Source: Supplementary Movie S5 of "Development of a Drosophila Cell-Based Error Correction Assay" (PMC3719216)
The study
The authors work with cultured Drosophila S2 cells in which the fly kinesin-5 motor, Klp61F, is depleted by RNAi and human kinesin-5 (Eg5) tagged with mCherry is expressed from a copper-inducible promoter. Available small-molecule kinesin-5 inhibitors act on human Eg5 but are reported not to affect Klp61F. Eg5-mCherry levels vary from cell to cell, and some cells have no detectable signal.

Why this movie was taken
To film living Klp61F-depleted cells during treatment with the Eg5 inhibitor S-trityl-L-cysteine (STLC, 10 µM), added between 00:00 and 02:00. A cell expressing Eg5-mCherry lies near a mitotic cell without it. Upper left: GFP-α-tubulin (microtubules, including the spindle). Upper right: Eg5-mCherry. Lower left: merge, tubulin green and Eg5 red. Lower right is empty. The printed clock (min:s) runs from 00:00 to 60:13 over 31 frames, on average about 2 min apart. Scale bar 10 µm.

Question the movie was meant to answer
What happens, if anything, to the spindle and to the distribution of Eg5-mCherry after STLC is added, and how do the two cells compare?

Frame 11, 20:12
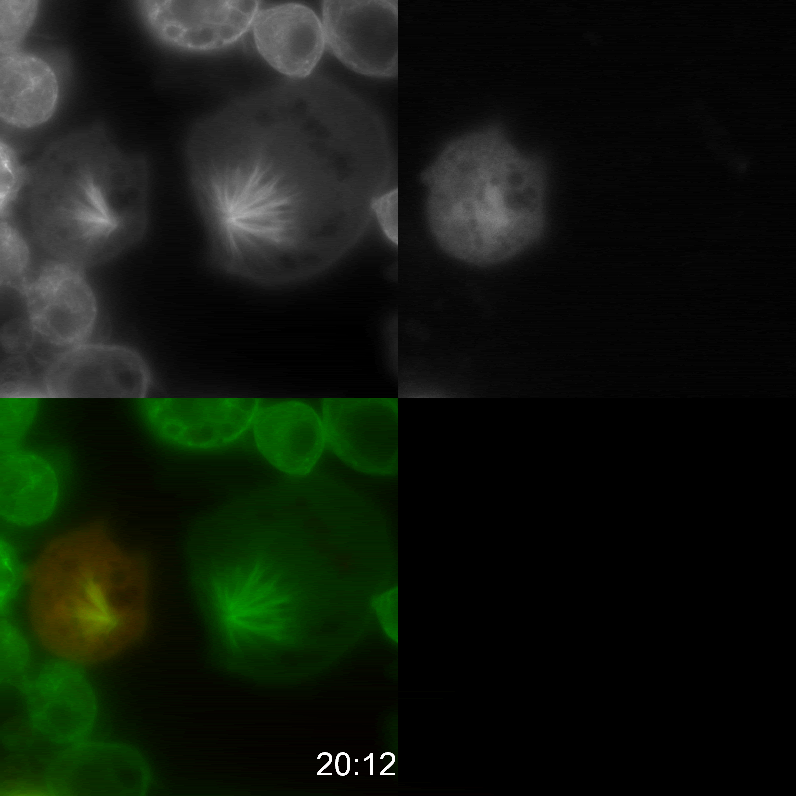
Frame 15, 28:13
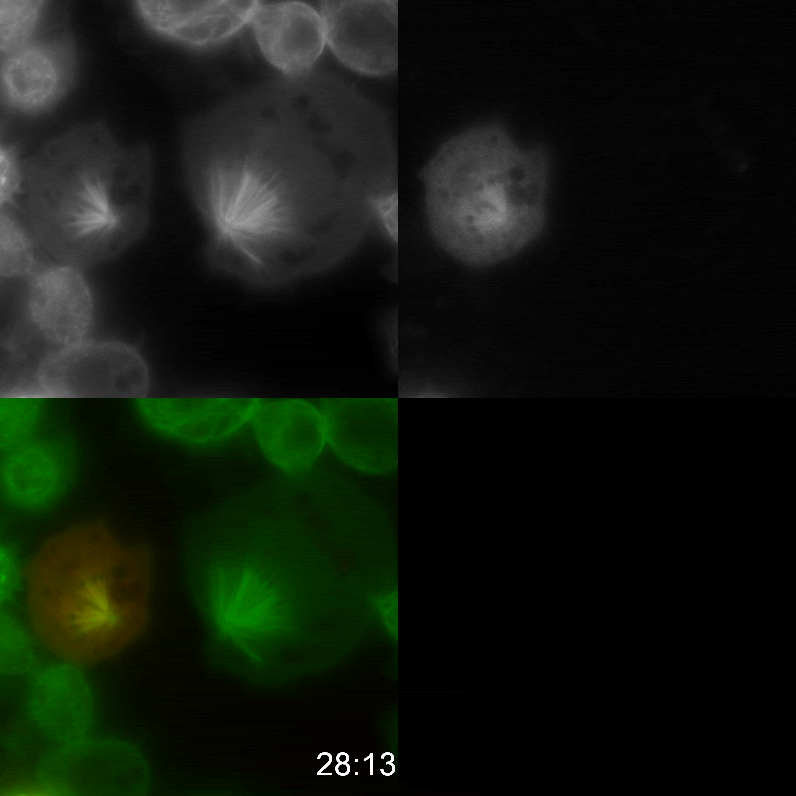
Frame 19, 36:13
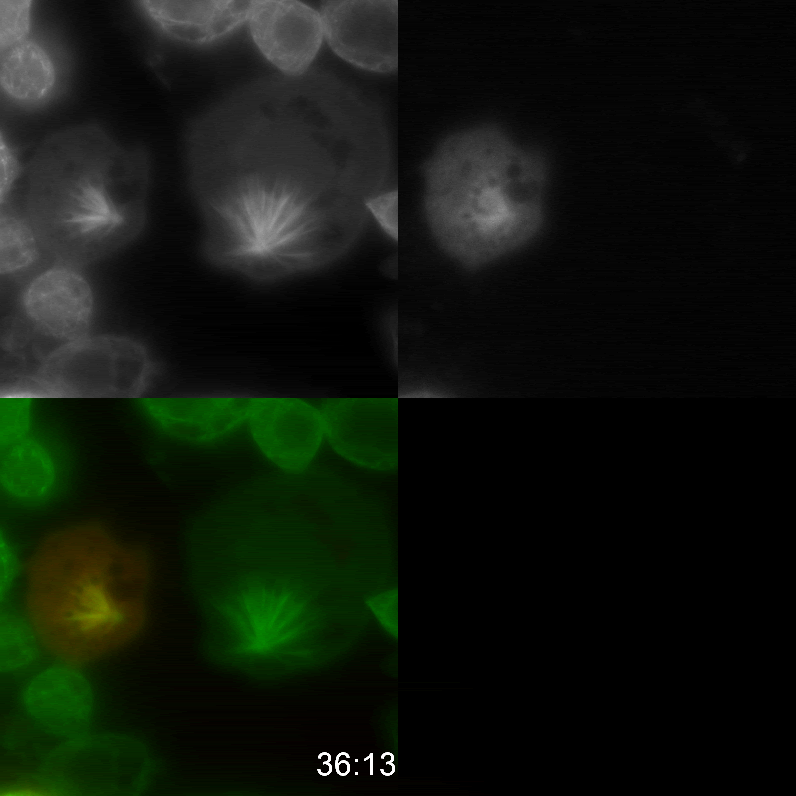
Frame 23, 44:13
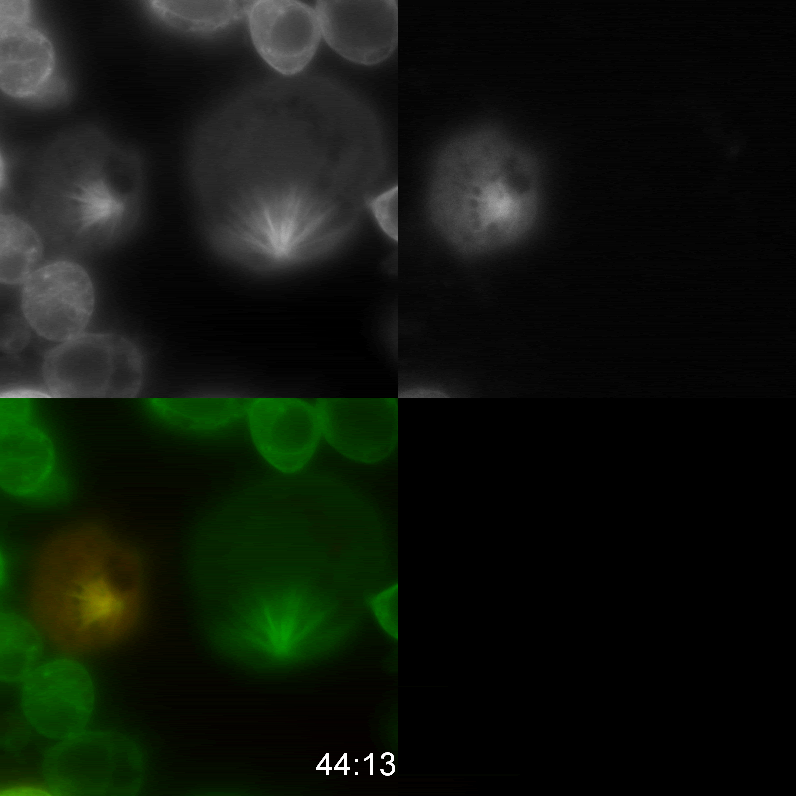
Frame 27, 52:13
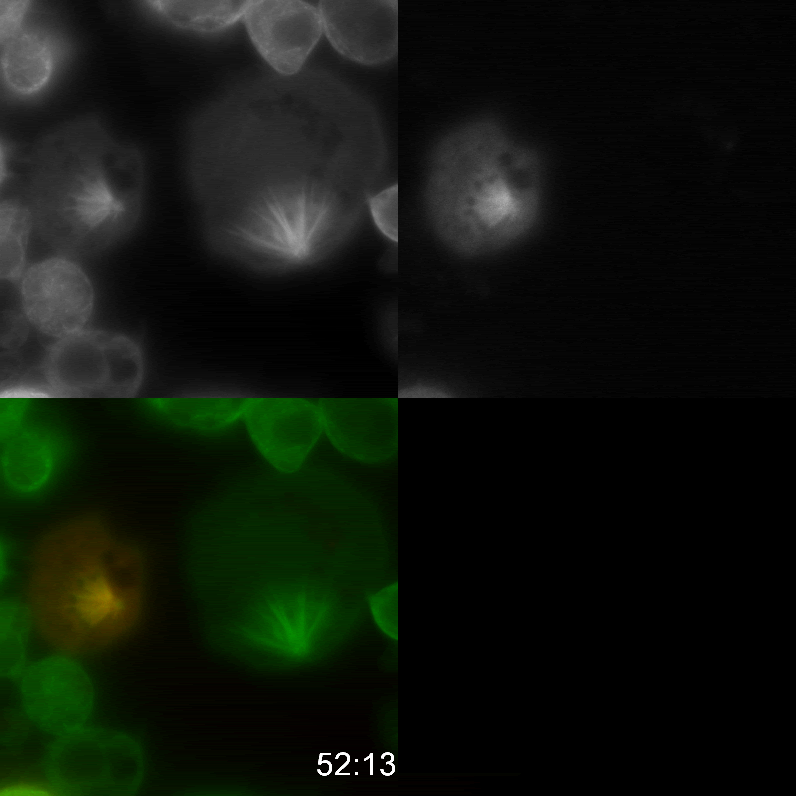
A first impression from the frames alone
Eg5 slowly gathers again on the collapsed monopole, with no wash-out marked and no return to bipolarity. Seen: Eg5-mCherry is a dim haze at 20:12. It then tightens into a patch matching the tubulin fan; the earlier notes put the fan-to-cytoplasm ratio at about 1.6 rising to 2.2-2.3. Tubulin contrast stays nearly flat and the whole cell dims. Inference: part of the motor regains microtubule association without regaining sliding. Possible causes are a weakly bound drug-motor state, retention through the tail or a partner, mitotic phosphorylation, or a falling effective drug level. If the drug level fell, the lack of pole splitting needs a second explanation, such as loss of antiparallel overlap once the poles have fused. Spindle localization and pole-separating activity are therefore uncoupled in this cell.

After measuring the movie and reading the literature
Inhibited motor slowly returns to the collapsed spindle
In one fly cell, an inhibitor knocks the human motor Eg5 off the spindle and the spindle collapses, but Eg5 slowly gathers there again between about 20 and 50 minutes, most strongly towards the pole, although no removal of the drug is marked and the two poles do not come apart.

Three limits come first. This is one cell at 10 uM STLC; clear repeats are 0 of 2 other STLC movies; and the tests that would name the cause (fresh drug, FRAP, soluble mCherry, full cell depth) cannot be run on these files.

Kinesin-5 pushes spindle poles apart. In this Klp61F-depleted fly cell human Eg5 does that work, and STLC stops it: within minutes the spindle collapses and much Eg5 moves to the cytoplasm. The paper plots this cell only to 20 min (Fig 3F).

The later return is real in the pixels. The Eg5 fan-to-cytoplasm ratio is 3.12 before drug, averages 1.73 over frames 4-11 and reaches 2.57 over frames 27-31, while the tubulin ratio stays at 2.5. The slope of Eg5 on tubulin falls from 1.38 to 0.50 and returns to 1.01. Eg5 over the fan rises in absolute terms while the cell dims. Bleed-through, saturation and repeated frames are excluded. One check went against it: tubulin fan texture falls late (rho -0.72), though the time trend survives correction (0.87). The returning Eg5 is weighted towards the pole, as it was before drug.

The interpretation is weaker. The first reader took the lack of pole splitting as uncoupling of localization from sliding. In Movie S6, where STLC is washed out at 21:44, Eg5 is back to its pre-drug ratio by about 37:45, with pole weighting, yet the spindle starts to look bipolar only at about 56-64 min. In fixed cells about 70% are still monopolar 30 min after wash-out and 52% at 60 min. S5 ends about 20 min after its midpoint, so its monopole says little about whether the returned motor is active.

I favour partial fading of inhibition, at about 45%. Against it, the dose is ten times that in S6, and S4 shows no return in 48 min, though it is bipolar and has Klp61F. S6 also rises before wash-out on the Eg5/tubulin index (0.43 to 0.70-0.81), mostly because tubulin contrast falls. Slow retention of inhibited motor stays open at about 32%.

The paper reports the loss, the lasting monopole, and re-association after wash-out, but not this return. What is new is one more case of reloading, without a marked wash-out. Its practical point is narrow: the paper chose inhibited cells by diffuse Eg5, and in this cell that sign weakens within an hour. Adding fresh STLC at 40 min would separate the two leading explanations.

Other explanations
1. Still-inhibited motor slowly retained on the monopole (tail binding, a partner, poleward carriage, mitotic phosphorylation), about 32%. For: constant nominal drug, pole-weighted filling, no splitting, and the partial pre-wash-out rise in S6. Against: pole weighting also follows real wash-out, so shape does not separate the two; S4 shows no slow return, though it is bipolar with Klp61F.
2. Focus, fan orientation or local thickness, about 13%. For: widefield imaging, one plane shown, tubulin fan texture falls late (rho -0.72). Against: tubulin contrast flat, slope doubles, trend survives correction (0.87-0.96). The soluble mCherry and full-depth tests cannot be run here.
3. Changed microtubules (more bundled or older), about 8%. For: long-lived monopole, more compact fan. Against: tubulin contrast unchanged; microtubule age cannot be seen.
4. Bleaching or display scaling alone, about 2%. Against: absolute fan Eg5 rises while the cell dims.

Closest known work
Nearest: PMC3719216 (opened), the source paper. Same: Eg5 reloads on a monopole before bipolarity after STLC wash-out. Left as new: a slow, partial, pole-weighted return in one cell at 10 uM with no wash-out marked.
PMC6934681 (opened, passages): STLC and monastrol trap Eg5 in a state of lower microtubule affinity, and inhibitors can separate Eg5-microtubule activities; also states pole enrichment. Differs: no slow return followed in living cells in the passages read.
PMC2592692 (opened, but the words searched gave no match; abstract only): Cdk1 phosphorylation of the tail raises Eg5 binding without changing velocity. Differs: no inhibitor time course seen.
PMC9393730, PMC9597087 (not opened; abstract openings): Eg5 inhibition in RPE-1; STLC-resistant Eg5 mutant. No reloading under drug mentioned there.
Ten searches found no report of slow reloading of wild-type Eg5 under continuous STLC. They cover open papers only; poleward-transport work that I recall was not retrieved.

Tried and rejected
Rejected: bleed-through, saturation, background drift, repeated frames, mask size, bleaching as sole cause. Focus weakened but not excluded. The first masks failed on frames 1-2 and were replaced. S4 masks were touched by label text and its tubulin background was unstable, so only its trend is used, with Fig 3D. Uncoupling inferred from missing pole splitting: rejected as a test, because the S6 lag and Figs 5B/6B show monopoles persisting longer than S5 had left. In S6 the non-expressing neighbour also becomes bipolar around wash-out, so recovery there cannot be credited to Eg5 alone in every cell.

